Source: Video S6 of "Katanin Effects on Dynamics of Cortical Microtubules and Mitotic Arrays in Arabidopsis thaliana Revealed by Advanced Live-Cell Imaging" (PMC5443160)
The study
The authors film microtubules in living epidermal cells of Arabidopsis seedlings, comparing wild type (Col-0) with ktn1-2, a knockout mutant lacking the microtubule-severing enzyme KATANIN 1, to test what katanin does in interphase and in cell division.

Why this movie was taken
It is the mutant example in the part of the study on mitosis and cytokinesis; Video S8 is the wild-type counterpart. It shows a ktn1-2 petiole epidermal cell and continues from the end of Video S5, which recorded the same cell at its preprophase band stage. Microtubules are labelled with GFP-TUA6 (tubulin), shown in greyscale in a single panel. Spinning disc 3D time-lapse; each Z-stack took 7.1 s. The printed clock runs from 0 to 01:29:00, with no units given; it is most likely h:min:s, about 89 min over 38 frames (roughly 2.4 min apart). Scale bar 10 µm.

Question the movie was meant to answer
How do the microtubule arrays of a dividing cell without KATANIN 1 change in form, position and timing through mitosis and cytokinesis?

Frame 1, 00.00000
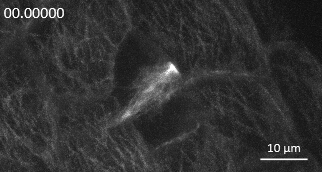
This petiole epidermal cell is preparing to divide: it has gathered most of its GFP-TUA6-labelled microtubules into one preprophase band across its middle, leaving the cortex on both sides nearly empty. The band is brightest at one end, where it probably turns down the side wall and many microtubules overlap along the line of view. Its trace there is compact, only about 2.5-3 µm wide, whereas over the outer face its strands fan out to about 4-7 µm with fraying edges. It has probably finished most of its narrowing, since the same cell already carried a band throughout the 3 h preceding recording (Video S5). Some of the hazy flanking signal could come from microtubules around the nucleus, which is not itself labelled. The neighbouring cells are in interphase, with fine cortical microtubules, combed parallel in some places and more net-like in others.

Normally the band marks the future division site, then disassembles as a bipolar spindle forms at about right angles to it. After the chromosomes separate, a phragmoplast builds the cell plate and expands outward to the marked cortex. Katanin severs microtubules, often at crossovers and branch points, which frees them for realignment and turnover. Without KATANIN 1, this cell must clear its band, focus its spindle and expand its phragmoplast by other means. The movie tests whether those steps become slow, misshapen or misplaced, though the mutant effect can only be judged against the wild-type movie.

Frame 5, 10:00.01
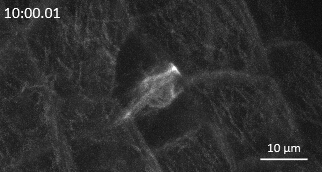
The cell is moving from a cortical array toward a nuclear one, as expected in late prophase. Over about 10 min, microtubules have gathered around the nucleus, while the preprophase band has kept its width and begun to dim. A faint curved edge beside the band by 5 min becomes a clear rounded outline by 8 to 10 min, bulging out on both sides of the band but more on one. The loose strands that flanked the band now merge with this outline, so many of them were probably perinuclear already. The dimmer interior suggests that the nuclear envelope still excludes tubulin, so this is probably a perinuclear cage preceding the spindle; no two focused poles are visible yet.

The band persists, brightest where it meets the side walls, and its trace on the side wall stays about 2.5 µm wide. Its strands away from the nucleus lose roughly a quarter of their signal while the neighbours' arrays beside it do not dim. This fits slow depolymerisation of the band, with freed tubulin perhaps feeding growth at the nucleus. The band is thus being emptied rather than narrowed in this interval, and the nucleus sits much closer to one end of it than to the other.

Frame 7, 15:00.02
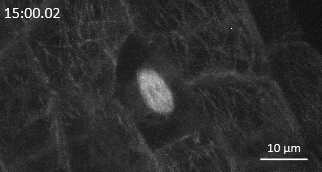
The cell has entered mitosis proper: within 5 min it has cleared its preprophase band and turned the perinuclear cage into a spindle. By 12 min the band has faded to remnants at the side walls, while the cage is brighter and thickest on two opposite faces, along the axis the spindle then takes. This suggests polar caps were forming before the nuclear envelope broke down. By 15 min microtubules fill the former nuclear space, so the envelope has almost certainly broken down, and no band is visible although the neighbours' cortical arrays remain clear.

The spindle is about 10 µm long and lies roughly at right angles to the lost band. Its blunt ends and slightly dimmer middle, perhaps unlabelled chromosomes, fit prometaphase or metaphase. This mutant can therefore remove its band and build a bipolar spindle quickly without KATANIN 1, probably by depolymerisation at the cortex and new nucleation around the chromosomes. Plant spindles lack centrosomes and can be blunt anyway, so poor pole focusing cannot yet be blamed on the mutation.

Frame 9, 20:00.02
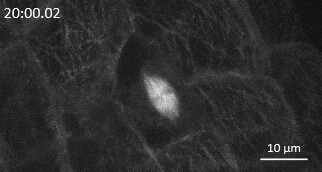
The cell is still in mitosis before chromosome separation, and its spindle is maturing. The blunt barrel seen at 15 min has become a tapered spindle by 20 min, with one end drawn to a clear point and the other less so. Its overall length stays near 11 µm while its width falls from about 6 to 5 µm, so the poles gather without the spindle lengthening. The spindle can therefore gather its poles at least partly without KATANIN 1, so the earlier bluntness probably reflected prometaphase. In other plant spindles, minus-end-directed kinesin-14 motors and crosslinkers help draw fibres together, and they may be doing so here.

Inside, the fairly even mesh has resolved by 17 min into two brighter halves flanking a dimmer middle, which at 20 min is a notch crossing only part of the width. This fits kinetochore fibres thickening on either side of chromosomes lining up at the equator, so metaphase is likely, though the chromosomes are unlabelled. The two halves have not moved apart, so nothing yet shows anaphase. The spindle axis shifts back and forth by less than about 10 degrees.

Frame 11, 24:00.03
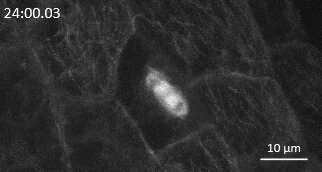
The cell has gone through anaphase and begun building its cytokinetic array within about 4 min. At 22 min the spindle is slimmer and slightly longer, with microtubules concentrated at both poles and a dimmer middle spanned by lengthwise fibres. This fits kinetochore fibres shortening as they pull the unlabelled chromatids poleward, leaving interzonal microtubules between them.

By 24 min the pattern has inverted: two bright blocks flank a thin, dimmer midline, while each end holds a dim pocket rimmed by microtubules, clearer at one end. The pockets are probably the separated chromosome masses, and the blocks the two halves of an early phragmoplast meeting where the cell plate will start.

The array is only about 13 µm long, so most separation probably came from chromatids moving toward the poles rather than the poles moving apart. New nucleation and stabilised interzonal microtubules probably fill the midzone, and this mutant starts that switch promptly without KATANIN 1. The phragmoplast is still far from the side walls, so its expansion remains untested.

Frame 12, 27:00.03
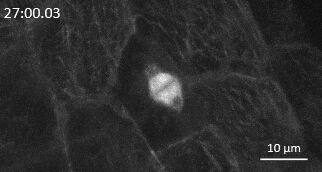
The cell has consolidated its phragmoplast and begun widening it. In 3 min the slim array has grown from about 5 to 7 µm across, while its end-to-end length has stayed near 12 to 13 µm. The microtubules now form two dense, nearly equal halves facing each other across a straight, tubulin-poor midline at about right angles to the spindle axis. In other plant cells, plus ends meet at such a midzone and vesicles carried there fuse into the cell plate, so assembly has probably started, although no plate marker is present.

Microtubules beyond the two halves have thinned to faint caps around dim pockets, probably the re-forming daughter nuclei. Polar fibres are likely depolymerising and supplying tubulin for new growth at the phragmoplast's sides. The array remains a filled disc, without the cleared centre of a later ring phragmoplast, and has not reached the side walls. Early widening therefore proceeds without KATANIN 1; central clearing and outward travel remain untested.

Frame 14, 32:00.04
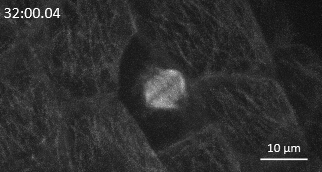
The phragmoplast is still expanding sideways and is probably starting to change from a solid disc to one with a denser rim. Between 27 and 32 min it widens from about 7 to 9-10 µm, close to the earlier rate, so expansion has not yet stalled without KATANIN 1. Its midline keeps the same tilt.

The array also shortens along the old spindle axis as the last polar caps fade and a dim pocket, probably a daughter nucleus, indents one face. Its interior has dimmed while parts of its edge stay bright, most clearly by 32 min. In other plant cells, microtubules depolymerise behind the maturing cell plate while new ones form at the leading edge, which would fit. A small focus shift, suggested by the neighbours' clearer cortical arrays, could add to the dimming, and no empty centre has opened.

The array sits off-centre: one edge is near a side wall while the other still has several micrometres to cross, so it may make contact on one side first.

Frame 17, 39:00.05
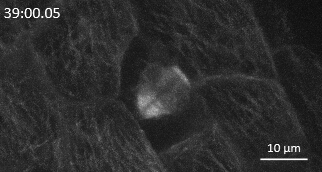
The phragmoplast has changed from a filled disc to a peripheral array and has apparently reached the parent wall on its nearer side. That edge stops advancing at about 34-36 min and then flattens by 39 min into a thin line along the wall, fitting cortical contact. The interior dims progressively from 34 to 39 min while both ends of the midline stay bright, so in this section microtubules are being lost from the middle and kept at the leading edges. A focus shift alone would not easily spare both ends. The older central plate is probably maturing as its microtubules depolymerise, supplying tubulin for nucleation at the margin, so clearing can occur without KATANIN 1, though some central haze remains.

Width grows from about 9-10 to 12 µm, now almost entirely on the opposite side, where the edge keeps its pace of about 0.35-0.4 µm per min as two thick halves still facing across the midline. It lies about 1-2 µm short of the wall line visible on that side. The preprophase band, however, ran about 4 µm past that line, probably down a wall sloping beneath the neighbour, so this edge still has a long way to go. The dim bulges on either side probably hold the daughter nuclei.

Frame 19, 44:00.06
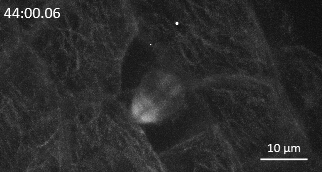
The phragmoplast is finishing asymmetrically, disassembling on the side that met the parent wall first while still working on the other. The thin line of microtubules along the nearer wall dims by 41 min and is gone by 44 min, roughly 8-10 min after that edge stopped advancing. It leaves two faint patches just inside the wall on either side of the midline, probably the last of the opposed microtubule sets there, lingering after that edge of the plate has reached the cortex. The neighbours' blurrier arrays indicate a focus shift, so some of this loss could be a change of plane.

The opposite edge advances about another 2 µm, still as two dense halves across a dark midline, and now overlaps the wall line visible on its side. This need not be contact, because the preprophase band extended several micrometres past that line. Its pace, close to 0.4 µm per min, shows no slowdown, so outward travel proceeds without KATANIN 1. What remains to be tested is when this edge reaches its cortex, how promptly these last microtubules are removed and when the daughters rebuild cortical arrays.

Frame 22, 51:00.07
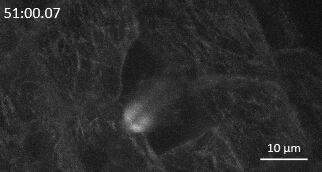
The phragmoplast has become one-sided and is still travelling: its remaining microtubules advance about 3 µm along the division plane in 7 min. The pace, about 0.4 µm per min, is steady and the surrounding walls barely move along this axis, so this is real progress. The front now lies about 2 µm beyond the line joining the visible stretches of parent wall, but still short of where the preprophase band ended. The cell therefore probably extends beneath its neighbour here, and the front is most likely still following the site the band marked rather than touching the cortex.

On the side that arrived first, the two faint patches fade into haze by 46 min and do not recover, supporting completed disassembly there. The leftover block stays compact, about 6 µm across, with two halves flanking a dark midline that is clear again at 51 min. Its trailing side is softer, which fits depolymerisation behind and nucleation ahead, a cycle that evidently runs here without KATANIN 1. Uneven arrival alone is not a mutant defect: this phragmoplast started much nearer one wall than the other.

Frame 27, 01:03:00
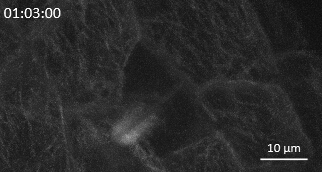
The phragmoplast is still completing the plate at its late side, advancing about 3-3.5 µm in 12 min. This pace, about 0.3 µm per min, is slightly slower than before. The surrounding walls barely shift along the division plane, and the microtubules now lie well past the line joining the visible wall stretches; the cell probably slopes beneath its neighbour.

The compact block has stretched into two parallel streaks about 9 µm long, with a dark midline visible through 60 min but blurred by 63 min. Haze farther back toward the first-finished side clears, while microtubules nearer the front linger. Depolymerisation may therefore lag behind advance, possibly because KATANIN 1 is missing, although a tilted plate or changing focus could produce the same tail. The block's peak brightness falls by about a fifth, but its summed signal does not, and the neighbours dim too, so this is spreading, focus and bleaching rather than clear disassembly.

A short isolated filament shows in one otherwise dark daughter at 51-58 min and is gone by 60 min, so lasting regrowth has not begun. Completion takes long on this side mainly because the front has far to go.

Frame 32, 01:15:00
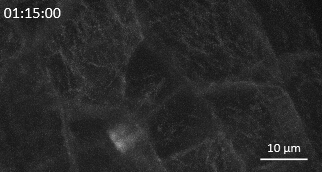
The phragmoplast has probably reached the cortex on its late side and is starting to disassemble, while the daughter cells begin rebuilding cortical arrays. Its front slows, advancing only about 1.5 µm from 63 to 70 min, and then stops. From 70 min it is a straight edge about 5 µm wide, brightest at 72-75 min, much as the first side was on contact. The trailing streaks retract from about 10 to 7 µm, mostly by 72 min, so lagging microtubules can be removed without KATANIN 1. The dark midline is clear again at 65-70 min, then blurs as the block fades, and the summed signal of the block falls by nearly half between 70 and 75 min.

Fine, sparse filaments appear in both formerly dark daughters from about 68-72 min and keep increasing, and a thin line between them probably follows the new cross wall. Neighbours' arrays were already sharp at 63 min, so focus alone is an unlikely cause. New cortical nucleation, perhaps using tubulin released by the phragmoplast, apparently starts before disassembly is complete.

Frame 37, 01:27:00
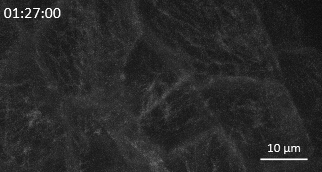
Cytokinesis is finishing: the cell has dismantled its last phragmoplast microtubules, and the daughters are building interphase arrays. The block at the late side is still bright at 77 min, drops sharply by 80 min to a faint line along the wall, and is essentially gone by 82-84 min. The neighbours' arrays stay visible during that drop, so focus alone is unlikely. Disassembly after apparent contact takes roughly 10 min, probably once plate fusion removes the support for nucleation. KATANIN 1 is thus not required for final clearance, although about an hour has passed since the phragmoplast formed; only wild type can show whether that is slow.

The daughters' filaments become longer and more numerous from 80 min, curving and crossing beside the new wall. By 84-87 min a line about 15 µm long brightens along that wall, while regions farther away remain nearly empty. Recovery is therefore uneven, probably through new nucleation at the adjacent cortex, though nucleus-based microtubules could contribute. No parallel order is evident yet.

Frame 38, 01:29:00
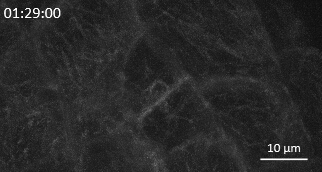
The daughter cells are still early in rebuilding their interphase arrays, and the movie ends before any parallel order appears. In these last 2 min the line along the new cross wall sharpens into a continuous band about 14 µm long. This fits microtubules gathering at the cortex on both of its faces, though the neighbours' altered arrays suggest a small focus shift that may show the wall more cleanly.

In one daughter, the streaks beside the wall give way to a small loop about 4 µm across. In the other, fine filaments branch out from near the wall into a mostly dark interior. The loop may skirt the daughter nucleus and the branches may run through cytoplasmic strands, so some regrowth is probably nucleus-based rather than cortical.

Without KATANIN 1, this cell completed mitosis and cytokinesis and laid a fairly straight wall along the orientation of its former band. The sparse, unaligned recovery cannot be called a defect from this movie: only about 20 min have passed since the first filaments returned, and the wild-type counterpart stops before this stage.

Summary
This dividing ktn1-2 cell passed its microtubules through the usual series of arrays, probably reusing tubulin through local depolymerisation and new nucleation. A preprophase band that had already narrowed (0 min) dimmed while microtubules caged the nucleus (8-10 min), then disappeared as a bipolar spindle formed (by 15 min). The spindle was blunt at first, became tapered by 20 min and probably entered anaphase around 22 min. By 24 min an early phragmoplast occupied the midzone, with two microtubule sets facing across a dark midline where the cell plate probably assembles. It widened, lost microtubules from its centre and apparently met the nearer wall at about 34-39 min, where it was largely gone by 44 min. The opposite edge kept travelling at about 0.3-0.4 µm per min, stopped at about 70 min and was dismantled by 82-84 min. Sparse filaments appeared in both daughters from about 68-72 min. At 89 min microtubules lined the new cross wall, but no parallel cortical order had returned.

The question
Partly. In form, the mutant cell made every division array: band (0-10 min), spindle (15-22 min), bipolar phragmoplast (24-80 min), then early interphase filaments (68-89 min). In position, the spindle lay about perpendicular to the former band, and the new wall keeps the band's orientation, but the nucleus and phragmoplast lay about 6 µm from one end of the division plane and 15 µm from the other. In timing, mitosis was not slower than in the wild-type counterpart (Video S8): spindle to anaphase took about 7-10 min here and 8-10 min in two wild-type cells, whose spindles also began blunt. Early widening was similar too, about 0.55 against 0.6 µm per min over both edges. A wild-type phragmoplast spanned its roughly 12 µm plane about 10 min after forming; this one took about 46 min, largely because one edge had a long way to travel, with only modest slowing after 51 min. Other work reports delayed mitosis, misplaced spindles, prolonged band maturation and delayed phragmoplast expansion in katanin mutants (PMC5702333). Here the off-centre position fits that list better than a slow front does. The preceding recording shows this cell holding a band for about 3 h, but the wild-type movie does not show a band's full life. It also ends before phragmoplast removal, so clearance and recovery cannot be compared.

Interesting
First, the late edge followed the band's line past the visible wall stretches and stopped about 2-4 µm beyond the band's visible far end (0, 63-75 min). The band may have marked a distant, sloping cortex, its deepest part out of view, that still guided the plate. Moderately sure of the alignment, less of the end point, given tissue drift; test with a persistent division-site marker such as POK1 or TAN1, plus a membrane dye, in 3D.

Second, each edge was removed about 10 min after it stopped at its apparent wall, though the two stops were about 35 min apart, so disassembly seems to be triggered locally rather than cell-wide. Fairly sure of the timing, less of the cause; test by imaging a plate marker such as KNOLLE with tubulin, and by displacing the phragmoplast to change arrival times.

Third, daughter filaments returned before the last phragmoplast was gone, and later gathered along the new wall and in a small loop. Recovery may start from several sites, including the nuclear surface. Tentative, because focus shifts; test by tracking EB1 comets and a γ-tubulin complex marker with a nuclear label in both genotypes.

